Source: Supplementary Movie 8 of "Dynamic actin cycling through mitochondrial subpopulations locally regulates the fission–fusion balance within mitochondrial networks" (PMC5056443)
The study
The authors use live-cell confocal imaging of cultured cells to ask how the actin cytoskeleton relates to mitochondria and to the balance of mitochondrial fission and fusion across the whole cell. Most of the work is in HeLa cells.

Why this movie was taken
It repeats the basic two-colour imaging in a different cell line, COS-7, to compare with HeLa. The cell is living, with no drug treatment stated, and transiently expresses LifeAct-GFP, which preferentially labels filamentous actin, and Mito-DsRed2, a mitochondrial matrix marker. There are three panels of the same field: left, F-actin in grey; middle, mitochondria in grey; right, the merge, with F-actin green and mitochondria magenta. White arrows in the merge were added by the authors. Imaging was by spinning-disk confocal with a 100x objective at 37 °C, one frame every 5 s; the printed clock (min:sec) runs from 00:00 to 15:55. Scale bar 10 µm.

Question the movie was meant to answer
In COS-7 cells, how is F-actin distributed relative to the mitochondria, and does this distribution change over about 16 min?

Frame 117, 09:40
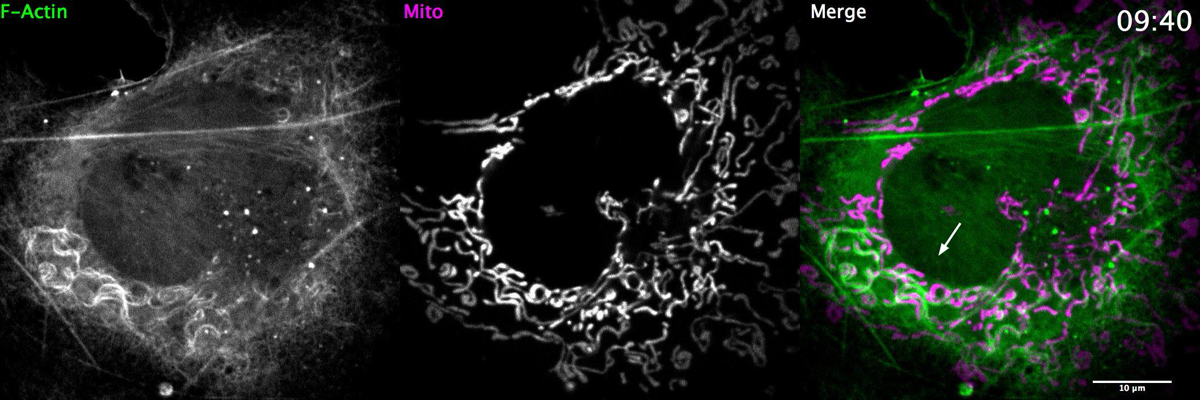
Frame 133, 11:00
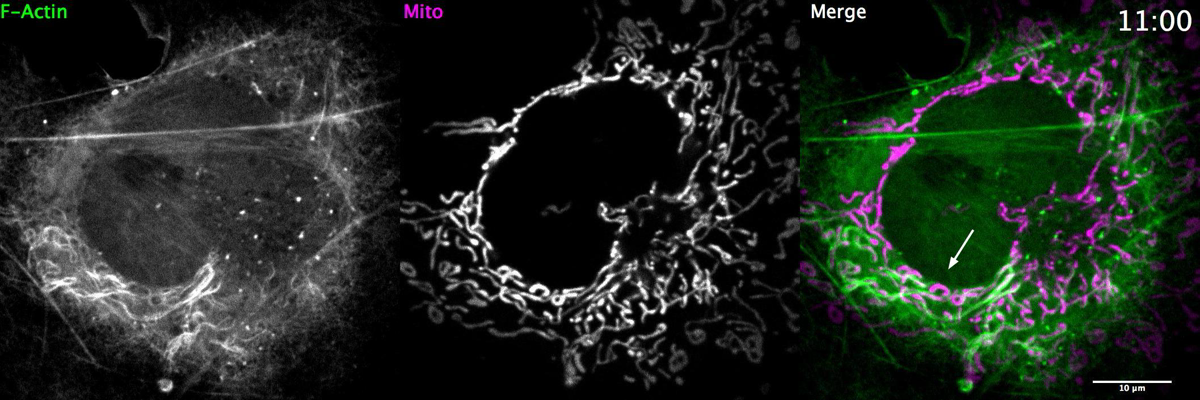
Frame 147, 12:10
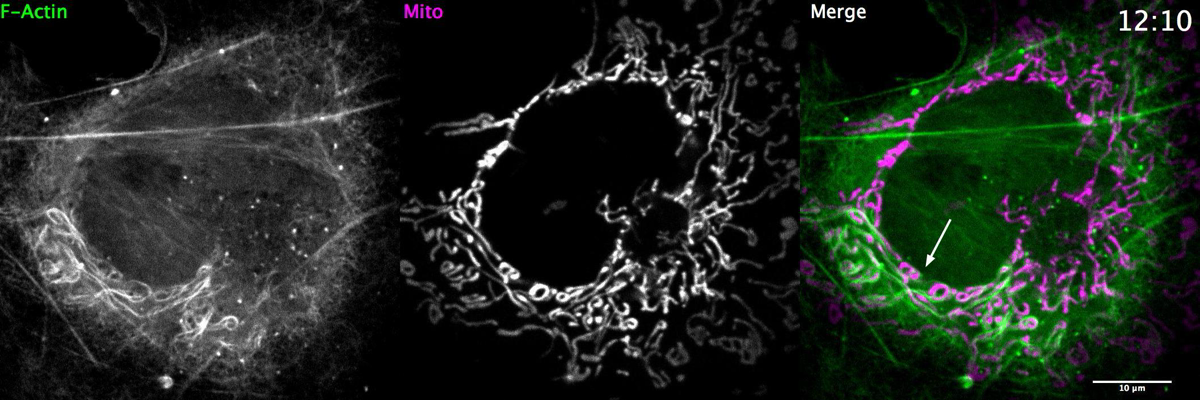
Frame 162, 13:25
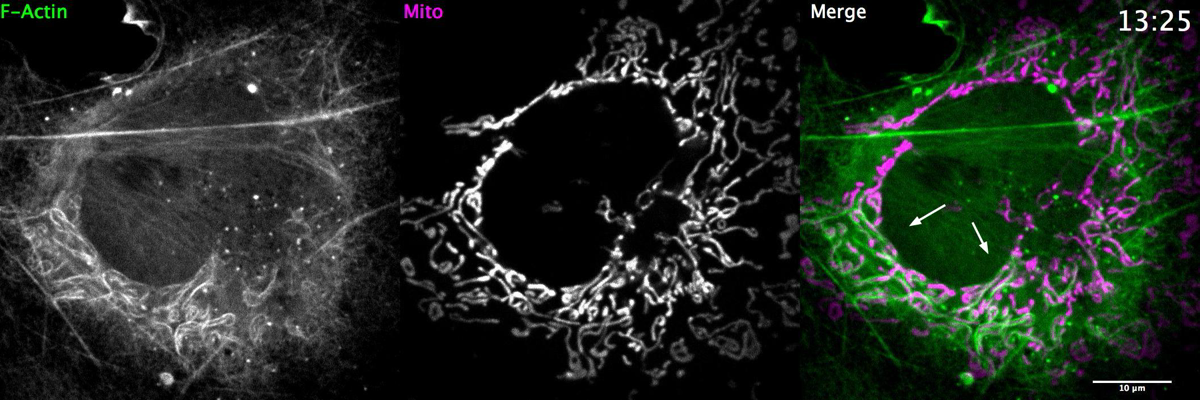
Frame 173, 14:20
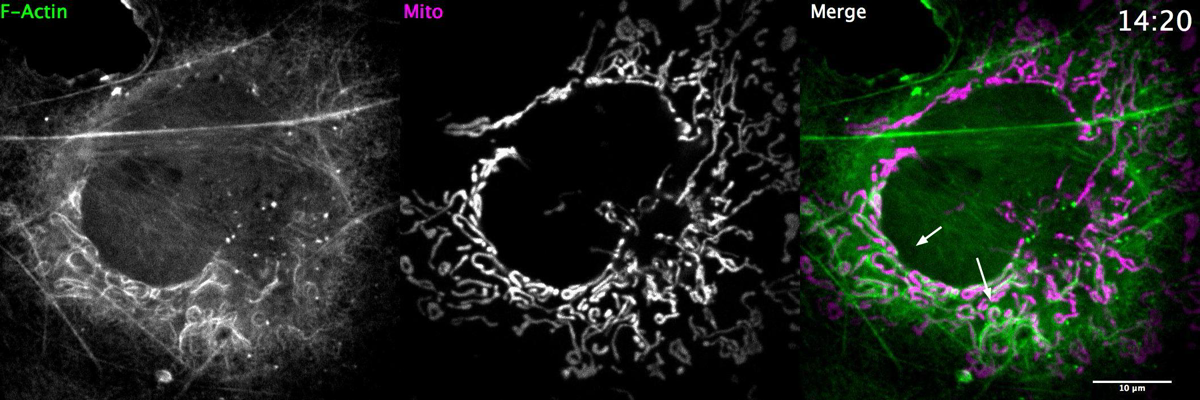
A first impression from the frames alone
Mitochondria are re-coated quickly, so the assembly broadens into a flickering arc. Seen: actin regrows backward to the indentation by 11:00, a gap in the arc opens near 12:55 and closes by 14:20, and front mitochondria lose LifeAct by 15:15 and regain it by 15:45. Inference: the refractory period, if any, ranges from tens of seconds to minutes and is shorter than a circuit time. This cell may have moved from a travelling patch to a sustained, patchy state. Whether that is a COS-7 property, probe load or a state of this cell is unknown.

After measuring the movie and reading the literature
One mitochondrial cluster quickly regained its actin coat
In one COS-7 cell, one of four mitochondrial groups followed by hand lost most of its actin coat and regained it within about half a minute, an early return that fits the irregular actin cycling the paper already describes.

Tests that failed or could not be run come first. A population off-time could not be measured, because automated re-coating counts were almost as high off mitochondria as on them (0.207-0.208 against 0.239 per track). There is no z-stack at 5 s and no second COS-7 cell or probe. Of four mitochondrial groups followed by hand, only one gave a clean cycle.

Actin in these cells coats one group of mitochondria for a few minutes and then appears on another. The first reader thought that late in this movie mitochondria are re-coated so fast that the patch becomes a flickering arc.

One event holds. A cluster at the front of the flank assembly was coated by about frame 170, nearly bare at frame 184 (15:15) and coated again by frame 190 (15:45). LifeAct contrast went 24.7, -1.2, 26.3 with mitochondrial signal at 143-165, below half-level for about 25-30 s. Masks shifted off the cluster and the cytoplasm around it show no such dip and return, and a neighbour brightened as it dimmed. Counting against it, the cluster remodels (pattern correlation 0.76 by frame 186), loses 10-15% of mitochondrial signal in a wider box, and there the actin dip is shallower, 28.1 to 10.6. Local z-movement therefore remains possible.

The arc gap at 12:55 is a partial dimming that refills by 14:20 (by eye), with a similar dip at frame 137. The indentation was never bare, and part of its new coat is on other tubules.

A new sustained state is not supported. The flank assembly spreads both ways and the lower-left fraction rises from 0.06 to 0.22, but the whole-cell fraction is flat. A second measure does rise, from 0.02 to 0.28, yet HeLa cells reach 0.28 and 0.32.

Early return also appears in one region of HeLa Movie 1, 1 of 4 movies opened. The paper plots it as 1 of the 8 boxes in Fig. 2d and Supplementary Figs 3 and 5 and says that progression to either side is usual. Supplementary Fig. 5 is this cell and shows the flank persisting.

What is seen is one fast off/on cycle on one cluster. Its cause, true depolymerisation, and any refractory period are untested. The likely reading is ordinary stochastic cycling with early return (0.65). Volumetric imaging at 5 s or faster, in many cells and with a second probe, would decide it.

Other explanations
(a) Small z-movement or remodelling of the tangled cluster, so that coated surface leaves and re-enters the plane. For: pattern correlation falls to 0.76, mito signal drops 10-15% in the wide box, and the paper traces apparent jumps to out-of-plane mitochondria. Against: actin contrast falls far more than mito signal, and the tight box stays at 143-165. A z-stack at 5 s is needed and does not exist. Probability 0.25.
(b) Neighbouring coated mitochondria entering the box. For: the donut traces and the failed flow control, and new tubules at the indentation. Likely for claim 3 and part of claim 2; about 0.1 for the front event.
(c) Global focus or display change. Against: the neighbour rises while the cluster falls, and cytoplasm is flat. Below 0.05.
(d) A sustained whole-cell state, or a COS-7 property. Only 1 COS-7 cell was filmed, so it cannot be tested; comparison with HeLa gives no support. 0.1.
(e) LifeAct load. Not testable.

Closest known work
Nearest, opened: PMC5056443 (source): same cycling, either-side progression, and one unremarked early return plotted in Fig. 2d. PMC11076292 (opened, keyword passages): same wave in HeLa and COS-7, requiring FMNL1; no off-time found in those passages. What is left as new: one half-minute off/on event on one cluster in one COS-7 cell. Abstract only: PMC5140269 (calcium-mediated actin reset, a transient whole-cell response), PMC12550048 (actin around damaged mitochondria within 2 min), PMC11184134 (excitable systems, general).

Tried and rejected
Optical-flow recoating counts: no useful difference between on-mito (0.239) and shifted (0.207, 0.208) points; off-times of 35 or 60 s discarded. Fixed-box fast dips (22 of 252 overlapping boxes): no off-mito control and mixed with movement; not used. Single-donut traces: contaminated and out of step with the reader's times. Sector on/off durations across movies: depend on sampling and normalisation. First angular kymograph: badly centred, replaced by a check.

